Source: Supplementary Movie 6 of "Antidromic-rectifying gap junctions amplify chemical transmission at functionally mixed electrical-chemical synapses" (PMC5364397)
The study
The authors use electrophysiology, genetics and behaviour in Caenorhabditis elegans to ask how chemical synapses and gap junctions between the AVA premotor interneurons and the A-type cholinergic motor neurons affect transmission and the escape response to touch.

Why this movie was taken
It is one of a set of nose touch recordings of different genotypes. This worm carries a knockdown (RNAi) of lgc-46, a gene of the Cys-loop ligand-gated ion channel family, in A-type motor neurons only (sense and antisense RNA under the unc-4 promoter). In the assay, L4-stage worms are touched on the head with a platinum wire, and the dorsoventral tail swings of backward movement are counted. Single greyscale view of one worm on a plain surface; no fluorescent marker is shown, and there are no labels, clock or scale bar. Frame interval and scale are not stated; many of the 420 frames are repeats (about 54 distinct).

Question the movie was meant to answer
How does a worm with lgc-46 knocked down in A-type motor neurons move before and after a touch to the nose?

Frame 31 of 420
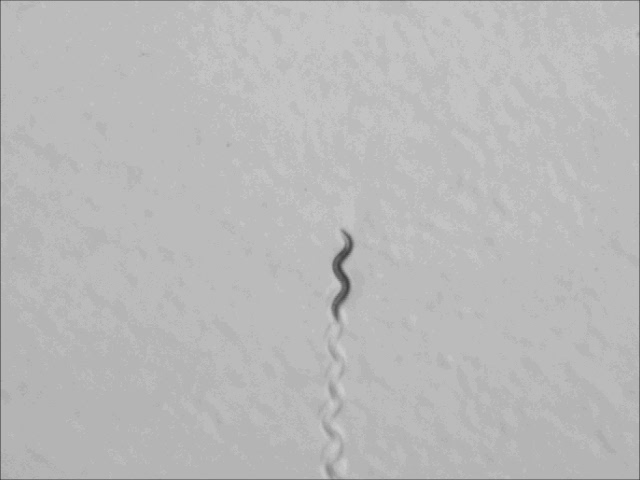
The worm is most likely crawling forward, its forward motor circuit undisturbed before the touch. Its body holds a regular dorsoventral wave of nearly two cycles, and a similarly wavy groove in the surface trails from one end, so that end is probably the tail and the leading end the head. A single frame cannot prove direction.

In C. elegans, each bend arises when cholinergic motor neurons contract muscle on one side while GABAergic neurons relax the opposite side. From other work, AVB interneurons and B-type motor neurons mainly drive forward crawling, whereas AVA and the A-type motor neurons (DA and VA) drive reversal. Touch to the head excites sensory neurons, which recruit AVA and related command interneurons; AVA then reaches the A-type neurons through chemical synapses and gap junctions.

Here lgc-46, encoding a Cys-loop channel subunit, is knocked down only in A-type neurons. If that channel helps them receive AVA's chemical signal, the reversal after touch should be altered, with fewer tail swings if the input is excitatory, while forward crawling could be largely spared. The well-formed wave shows that basic muscle coordination is intact; it does not yet test the escape pathway.

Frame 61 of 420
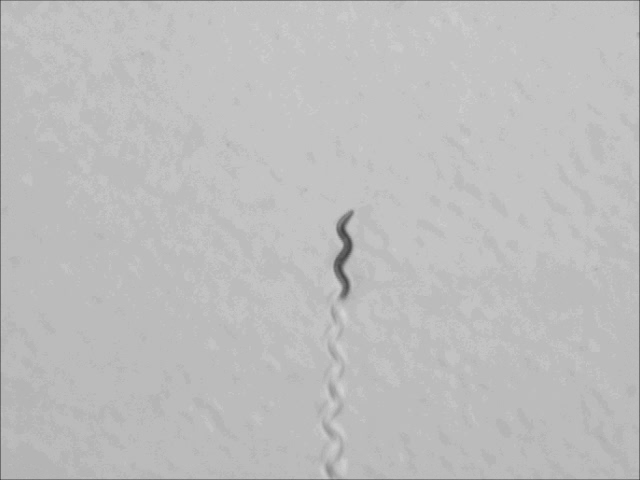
The worm is crawling forward, which confirms the direction inferred earlier: the head end advances by about a fifth of a body length, and the tail leaves a freshly vacated stretch of groove behind it. The head swings from one side to the other and lays down a new bend, while the bends behind it stay almost fixed on the surface as the body slides through them. The contraction wave is therefore passing from head to tail at nearly the speed the worm advances, with little slip.

In other work, head motor circuits start each bend, and B-type motor neurons pass it backward, partly by sensing the bend of the segment in front; AVB keeps them active. That machinery appears to work here despite the A-type-specific lgc-46 knockdown, as expected if A-type neurons contribute mainly to reversal. No wire or reversal is visible yet, so the AVA-to-A-type pathway remains untested.

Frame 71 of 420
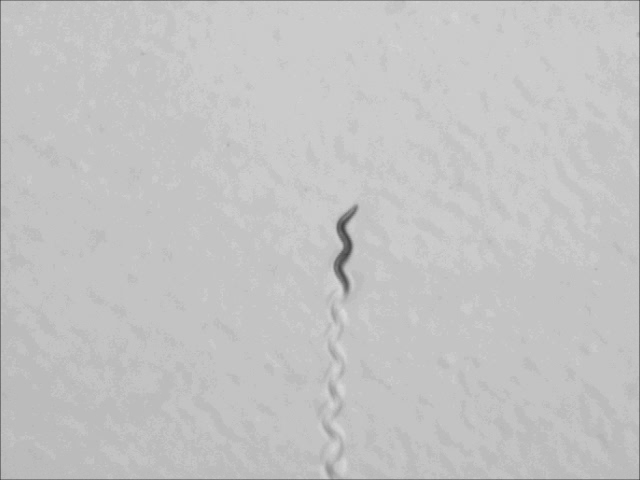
The worm is still crawling forward, now partway through a single head swing. The head advances by less than a tenth of a body length and the tail moves up by a similar amount, while the mid-body bends hold their places on the surface. The body is still threading through bends it has already made rather than slipping.

The head and neck keep reaching toward the same side, so the bend just behind them deepens and the next opposite bend has not yet begun. Head and neck muscles on that side are probably still the more active. In other work, proprioceptive feedback helps end such a swing by switching drive to the opposite muscles; this short interval does not show that switch.

No wire is visible and the worm has not stopped or backed up, so this remains pre-touch behaviour and says nothing yet about how lgc-46 loss affects signalling from AVA to the A-type neurons.

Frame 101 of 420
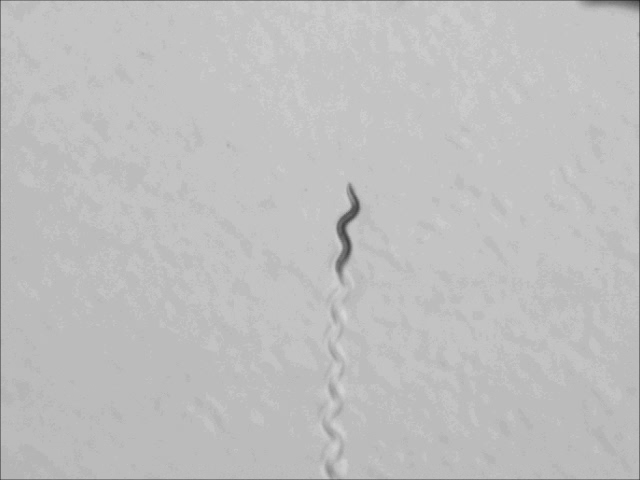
The worm switches its head swing to the opposite side while crawling forward, the step the previous interval did not include. The nose tip curls over first, then the neck follows, and by the end the head points back across the body axis. A new bend now sits about where the nose had been, and the older mid-body bends stay in place as the tail moves up by a little over a tenth of a body length.

Muscle activity has probably passed from one side of the head to the other. In other work, such switching depends on head motor circuits and on proprioceptive feedback from the bend itself. The forward rhythm therefore still runs despite lgc-46 knockdown in A-type neurons.

A dark object, probably the platinum wire, has just entered the field, but it is still more than two body lengths from the nose. The worm has not paused or reversed, so the head-touch pathway to AVA is still untested.

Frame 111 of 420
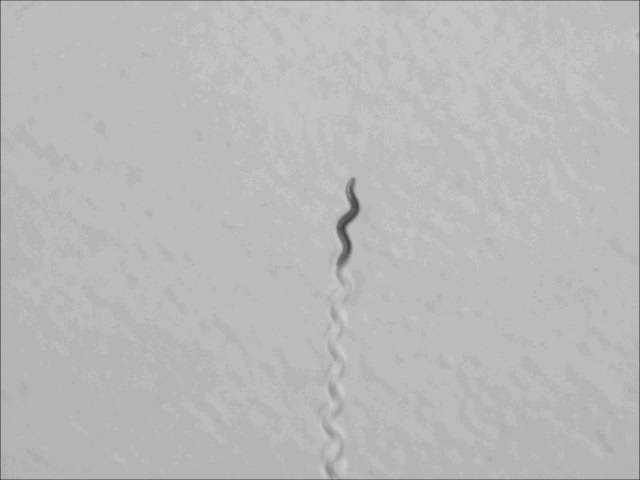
The worm keeps crawling forward and starts its next head swing. The nose tip now hooks back to the opposite side while the neck behind it still leans the old way, forming a shallow new bend. As in the previous swing, the change begins at the nose. The foremost muscles have probably already switched sides while the neck muscles lag, though a two-frame comparison cannot show the exact order.

The head adds just under a tenth of a body length of new track and the older bends stay in place on the surface. The dark tail end has moved up, leaving fresh groove, although the pale tail tip is hard to tell from the groove. Head rhythm and its backward spread along the body still look regular, so lgc-46 knockdown in A-type neurons is not visibly disturbing forward crawling.

The object thought to be the wire is out of view again, without having reached the worm. With no contact and no reversal, AVA-to-A-type signalling remains untested.

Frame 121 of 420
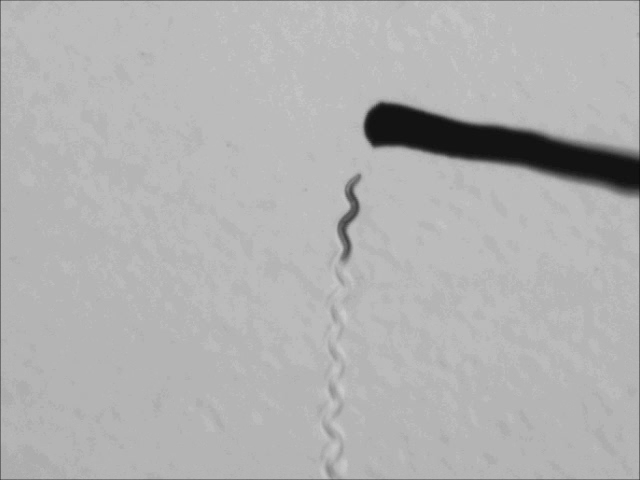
The worm is still crawling forward and has carried the head swing it had just begun further to the same side. The nose now reaches well across the body axis, and the shallow neck bend has become a clear curve, so head and neck muscles on that side are probably now contracting together. The older bends hold their places on the surface while the tail moves up by less than a tenth of a body length, so the head-to-tail wave continues.

The platinum wire, now unmistakable, has arrived just ahead of the worm, but a gap of about a quarter to a third of a body length separates it from the nose. The head tilts toward the wire, but this swing began before the wire came close, so it is probably just part of the forward rhythm.

With no visible contact, the nose mechanosensory neurons have probably not yet been driven by the wire. The worm has not reversed, and this says nothing against AVA-to-A-type transmission in the lgc-46 knockdown.

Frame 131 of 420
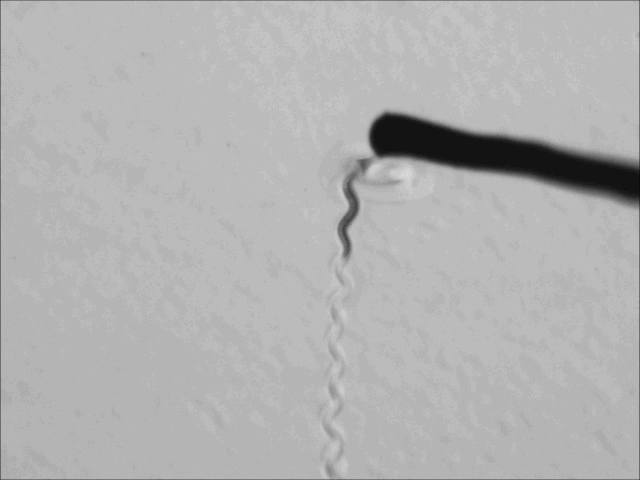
The worm's head has now met the wire, so the escape circuit is receiving its first mechanical stimulus. The wire has come down against the nose region and dented the surface around it. That distortion blurs the head, so the exact contact point and the apparent lengthening of the head are uncertain.

From other work, nose touch excites sensory neurons such as ASH, FLP and OLQ, while touch farther back on the head also recruits ALM and AVM; these pathways promote AVA activity and restrain forward drive. Which of them this press activates cannot be told here.

The worm has not yet reversed: the mid-body bends keep their places and the tail is still slightly farther forward than before. Sensory signals may already be reaching AVA, but no backward wave is visible. This moment is too close to contact to count as a failure of AVA-to-A-type transmission in the lgc-46 knockdown; the movement that follows is the test.

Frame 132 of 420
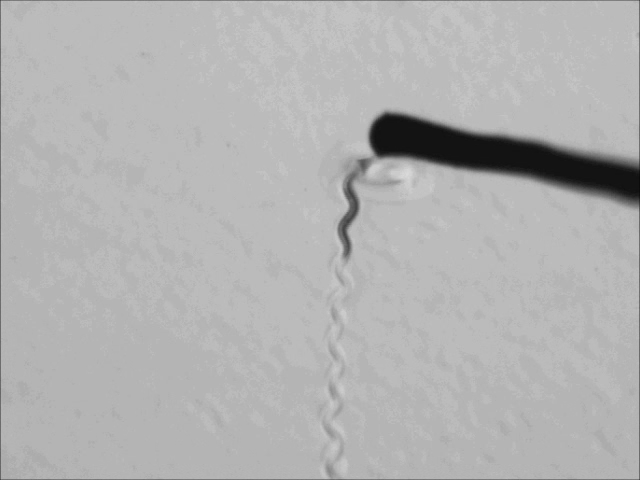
The worm shows no new movement: its head is still against the wire, and every body bend and the tail hold exactly the positions they had at first contact. Because even the wire and the dent in the surface are unchanged, this is most likely a repeat of the same recorded moment, so it should not be read as the worm freezing or pausing after the touch.

The stillness therefore gives no measure of how long sensory signals take to reach AVA, or of how well AVA drives the A-type motor neurons when lgc-46 is knocked down. The escape response remains untested until the next distinct image shows whether the tail begins to back into its groove.

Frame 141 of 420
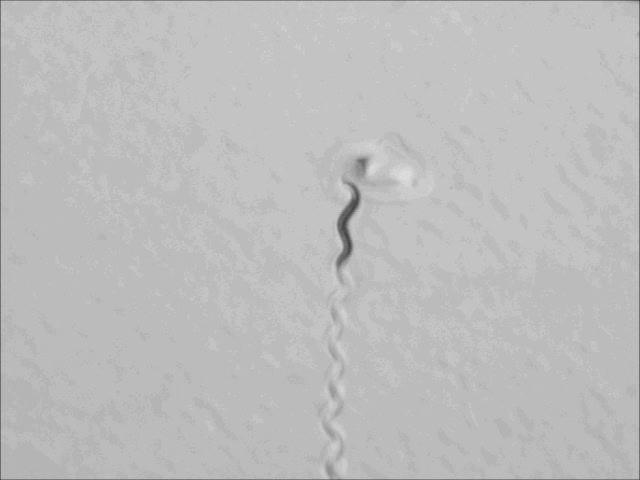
The worm has begun to reverse, the first visible output of its escape circuit. The wire has gone, the head has drawn back from the dent, and the dark tail end has backed by roughly a tenth of a body length into the groove it had left. A new bend has formed at the tail while the mid-body bends stay nearly in place, so the body is threading backward along its old track. That pattern suggests an active tail-to-head wave rather than a push from the wire.

Touch has probably activated AVA, which now drives the A-type motor neurons. lgc-46 knockdown therefore does not abolish the start of reversal; gap junctions, other receptors or residual LGC-46 could carry the signal. Only the first tail bend is visible, so reversal strength cannot be judged yet.

The dark wedge at the nose stayed in the dent after the worm withdrew, so the earlier apparent lengthening of the head was at least partly surface distortion.

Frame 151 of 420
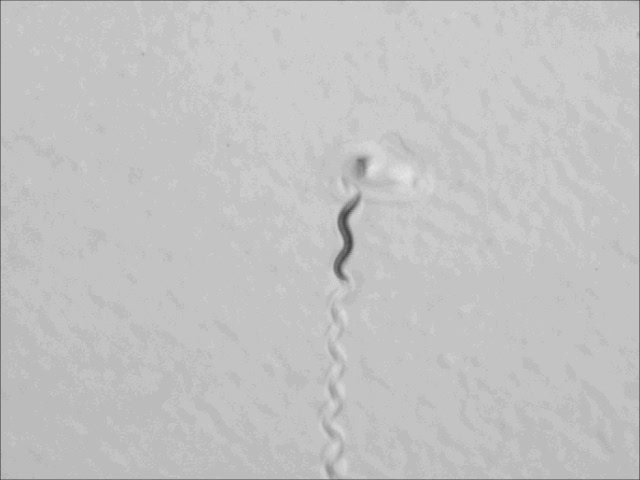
The worm keeps reversing, so its escape output has outlasted the wire contact. The whole body backs by roughly another eighth of a body length: the head has left its last hooked bend as an empty groove beside the dent, and the tail has slid back into its old track. The bends hold their places on the surface while the body passes through them, so relative to the body the wave is travelling from tail to head.

The tail bend begun earlier is now a full curve, and the tail tip has turned to the opposite side. Dorsal and ventral tail muscles are therefore probably alternating, as expected if AVA is still activating the DA and VA neurons. The old groove may help guide the tail, but it cannot supply the backward thrust.

lgc-46 knockdown thus permits the reversal to spread beyond its first bend. Whether it shortens the response depends on how many more tail swings follow.

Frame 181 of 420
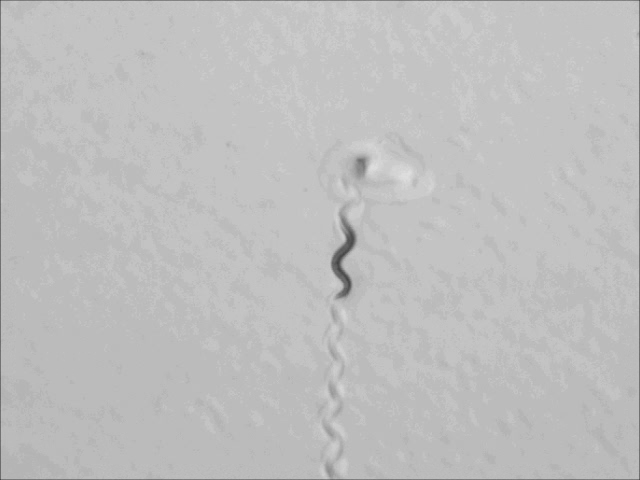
The worm sustains its reversal and completes the tail swing it had only begun, so backward motor drive is continuing after the touch. The body retreats by about a fifth of a body length, leaving the foremost bend as an empty groove, but each step is smaller than in the first moments of the reversal. The tail first extends toward one side, then curves fully, and its tip now hooks back the other way, beginning another swing.

The bends stay nearly in place on the surface. Those in the rear half have become clearly sharper than during forward crawling, while those farther forward have only regained about their usual depth after the body flattened at the start of the reversal. Dorsal and ventral muscles near the tail are therefore probably contracting alternately and more strongly, with DA and VA neurons passing the wave from tail to head under continued AVA drive. The head trails along the existing track without a clear swing of its own; in other work, tyramine from RIM suppresses head movements during escape (PMC3614513), but that cannot be tested here.

lgc-46 knockdown thus leaves repeated tail bending possible. With the response unfinished, this does not show that transmission is normal.

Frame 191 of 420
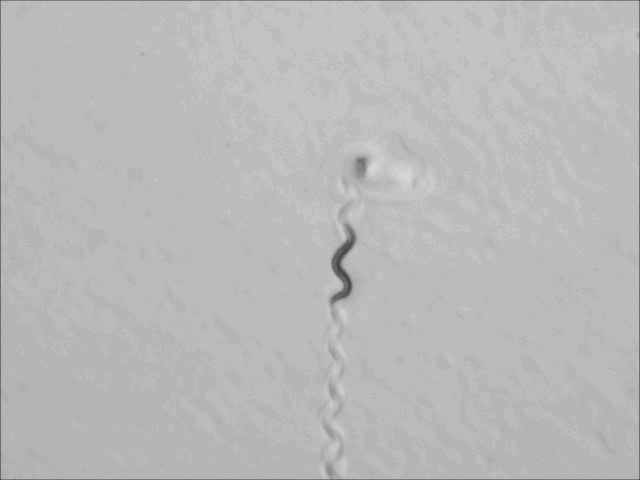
The worm is still reversing and carries its latest tail swing across the body axis, so its backward motor program is still running well after the wire left. The tail backs by a little under a tenth of a body length and now reaches to the opposite edge of its old track, while the head withdraws by a similar amount and leaves more empty groove. The bends ahead of the tail keep their places, so the body is still threading backward without obvious slip.

The most posterior A-type neurons on the newly bending side are probably now the more active. In other work, A-type neurons can generate rhythmic activity themselves, with AVA setting how strongly they run, so this swing need not mean a fresh signal from AVA.

Progress per frame is close to that of the previous interval, with no clear sign of fading, although repeated frames make speed approximate. The lgc-46 knockdown has therefore not cut the reversal short by this point, but the swing is not yet complete.

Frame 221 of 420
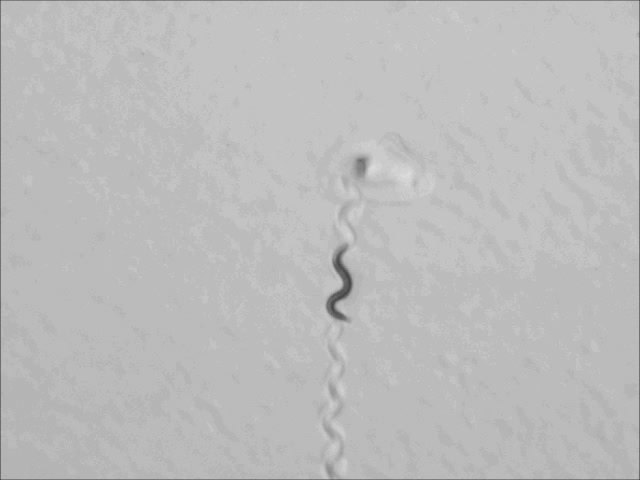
The worm's reversal continues, and the tail swing that was incomplete at the last note now finishes and gives way to the next. The tail first curls at one edge of the track, then hooks back and crosses the body axis, leaving a full posterior bend. Head and tail both retreat by about a fifth of a body length. The foremost bend becomes empty groove while the mid-body bends hold their places, so backward thrust continues without obvious slip.

The tail tip reaches to or slightly past the edge of the old track, which favours active bending over passive guidance by the groove. Activity has probably passed between the posterior DA and VA neurons.

Repeated swings show that A-type output persists despite lgc-46 knockdown. What LGC-46 would normally add is not obvious. In other work it is an acetylcholine-gated, anion-selective channel (PMC9962794) that sits at motor neuron release sites, and its loss prolongs evoked release (PMC5102579). That role predicts stronger output without it, whereas a role in receiving AVA's signal predicts a weaker reversal. The worm's tail swings alone cannot separate the two.

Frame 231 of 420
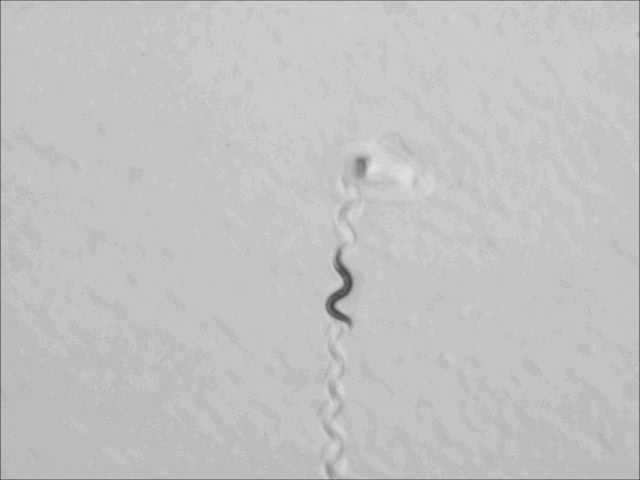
The worm is still reversing. Its tail has carried the current swing past the edge of the old groove, and the tip is just turning backward to start the next bend. Head and tail both retreat by a little under a tenth of a body length, close to the recent pace, and the mid-body bends keep their places on the surface.

The tail now lies clearly outside the groove left during forward crawling, which strengthens the case that its muscles are actively setting a new path rather than being guided by the old one. The posterior DA or VA neurons on one side have probably driven this swing, and the turning tip suggests that activity is beginning to pass to the opposite side.

The posterior bends are deeper than in the forward track, but this does not point to a lost LGC-46 brake: the wild-type worm recorded in the same assay bends its rear half about as deeply. It also backs faster, covering about one and a quarter body lengths over a similar stretch after touch where this worm has covered about three quarters. Bend depth therefore looks ordinary for an escape while backward progress looks reduced, which leans toward weaker A-type drive, though with one worm each.

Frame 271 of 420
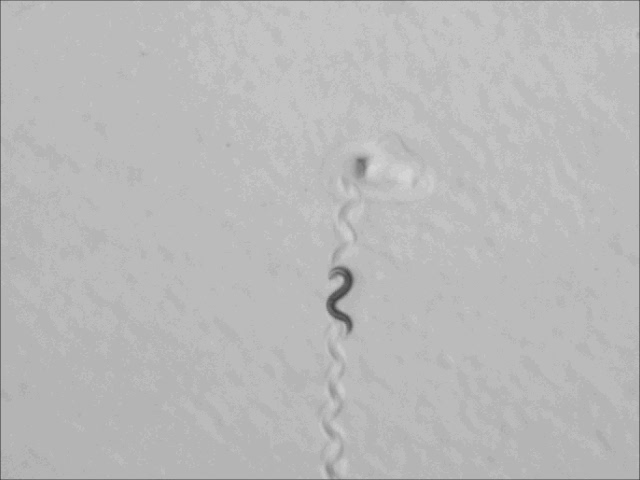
The worm's reversal is ending, and its head is beginning a deep turn. The tail backs by less than a tenth of a body length in ever smaller steps, then stops; its tip has turned backward but does not complete another swing. The mid-body bends stay nearly in place. The head keeps withdrawing, but increasingly by curling: the neck bends sharply and the nose ends up hooked back toward the body.

This separates the two ends: A-type output that propagates reversal has probably fallen, while head and neck muscles on one side contract strongly. In other work, reversals of four or more body bends usually end in an omega turn, begun by a steep ventral head bend, while short ones usually end in shallow head bends and modest deflections (PMC3614513). This may be the start of an omega turn, but the ventral side cannot be identified and the bend has not closed.

The lgc-46 knockdown has thus allowed about four tail swings, the last incomplete, and a retreat of about 0.8 body length. The wild-type worm recorded in the same assay makes six or seven swings and backs about 1.5 body lengths. The shorter reversal fits weaker transmission onto A-type neurons, but worms vary and this is one of each.

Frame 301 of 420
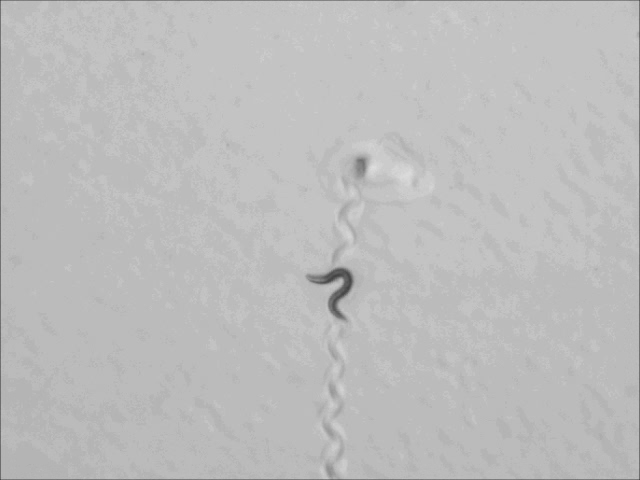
The worm has ended its escape reversal and is crawling forward again on a new heading. The hooked head opens outward first, then pushes onto unmarked surface roughly at right angles to the old track. The tail follows, moving forward by about a seventh of a body length. The deep bend now stays almost fixed on the surface while the body threads through it, so the wave again passes from head to tail. The nose tip has begun to curve the opposite way, so head swinging is probably resuming.

Command has probably shifted from AVA and the A-type neurons to AVB and the B-type neurons. In other work, mutual inhibition between these circuits makes such switches abrupt.

The head never closed onto the body, so this looks like a shallower reorienting turn than the omega turn suggested earlier. lgc-46 knockdown in A-type neurons has thus left the worm able to finish reversing, turn away from the touch site and restart forward movement, though one worm cannot show whether the switch came at the normal time.

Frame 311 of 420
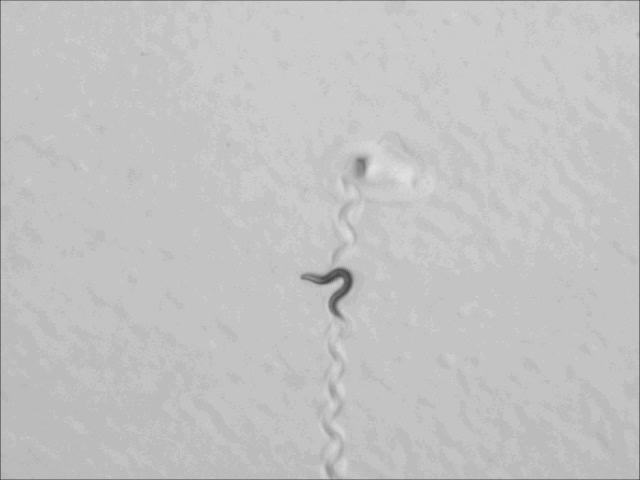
The worm keeps crawling forward, slowly, as it establishes a new head-to-tail wave on its new heading. The head advances by roughly a twentieth of a body length onto fresh surface, and the tail tip draws slightly away from its old groove. The deep turn stays in place as the body threads through it. The shallow bend in the neck has become more distinct, opposite in sense to the turn behind it, so head and neck muscles on the other side are probably now contracting.

This supports the earlier reading that head swinging was resuming, and B-type motor neurons are probably beginning to pass the bends backward. Progress is about half, or a little less, of that seen over similar intervals before the touch. Fresh surface is not the likely cause, because the worm was also breaking new ground before the touch. Pulling the body round the sharp turn could slow it, or forward drive may still be recovering from reversal. The slowness cannot be assigned to lgc-46 knockdown.

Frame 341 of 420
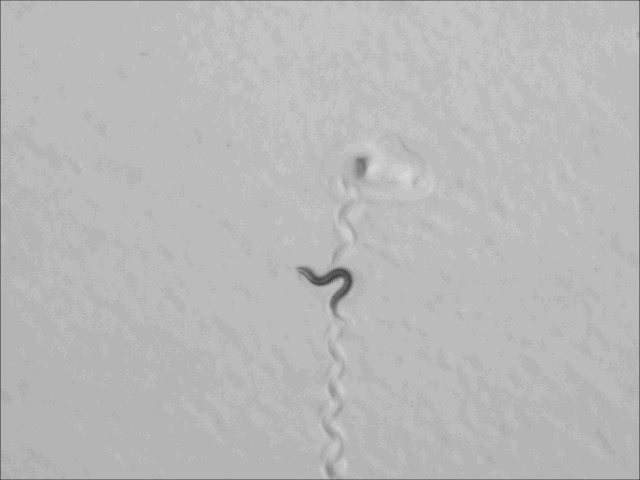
The worm's forward crawling stalls and then resumes as its head begins a fuller swing. At first the head gains no ground, even drawing back very slightly, and stays almost straight. The nose then lifts toward the side of the touch site, deepening the shallow neck bend into a clear curve before the head pushes forward. Net progress is less than a tenth of a body length, nearly all of it in the last third of the interval. The turn behind the neck holds its place, and the dark tail end ends slightly farther forward, so there is no second reversal.

Head and neck muscles on the newly bent side have probably strengthened their contraction, giving B-type neurons a bend to pass backward. The nose tip is just flattening back the other way, perhaps the start of the next swing.

The stall lasts through about two thirds of the interval, which supports the idea that forward drive is still recovering after escape; a brief pause before the next head swing would look the same. Nothing ties it to lgc-46 knockdown in A-type neurons.

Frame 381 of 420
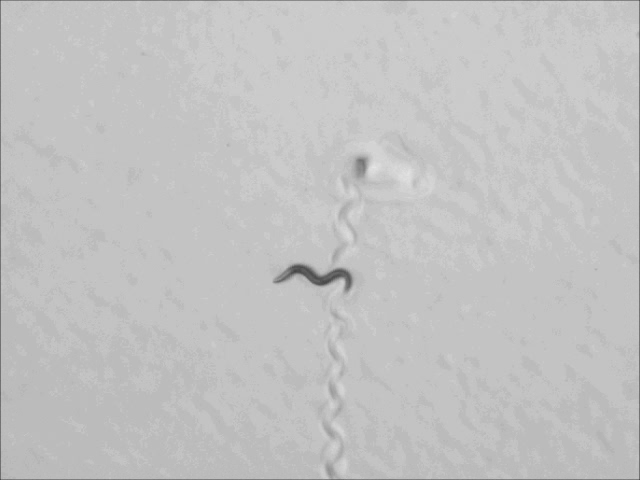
The worm has recovered sustained forward crawling on its new heading. The head gains roughly a fifth to a quarter of a body length of fresh surface, and the dark tail end leaves the old groove and threads most of the way through the deep turn. The turn and the bend in front of it hold their places, so bends that formed in the neck now lie farther back along the body.

The nose swings away from the touch side, as its flattening suggested, and hooks sharply. As the head then pushes on and the nose straightens, a new bend is left just behind it. Head circuits are therefore probably alternating sides again, with B-type motor neurons passing each bend backward.

Progress is now close to the pre-touch pace, so the slow restart was temporary, as expected if forward drive was recovering from reversal. lgc-46 knockdown in A-type neurons leaves no obvious lasting defect in this worm's forward crawling, which says little about AVA-to-A-type transmission.

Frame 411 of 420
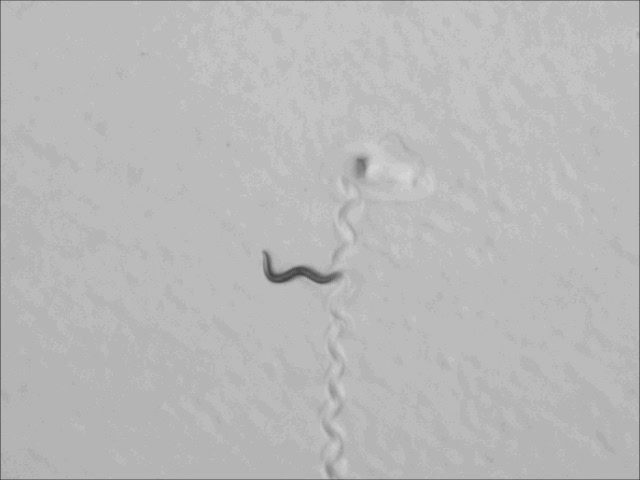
The worm keeps crawling forward and makes its deepest head bend since it resumed, turning the head back toward the side of the touch site. The nose tip flips first while the neck is still nearly straight. The neck then folds until the head stands almost at right angles to the body, roughly parallel to its original heading. Head and neck muscles on that side are therefore probably contracting strongly together.

Meanwhile the tail slides out of the post-reversal turn, gaining roughly a sixth of a body length as the mid-body bends hold their places. The head-to-tail wave, probably carried by B-type motor neurons, has now taken the whole body through the turn.

Because the tail never backs up, this is not a second escape reversal. It could be an exaggerated swing or a voluntary course change, but the outcome is not yet visible. Such head bending relies mainly on head motor circuits in other work, so it cannot be assigned to lgc-46 knockdown in A-type neurons.

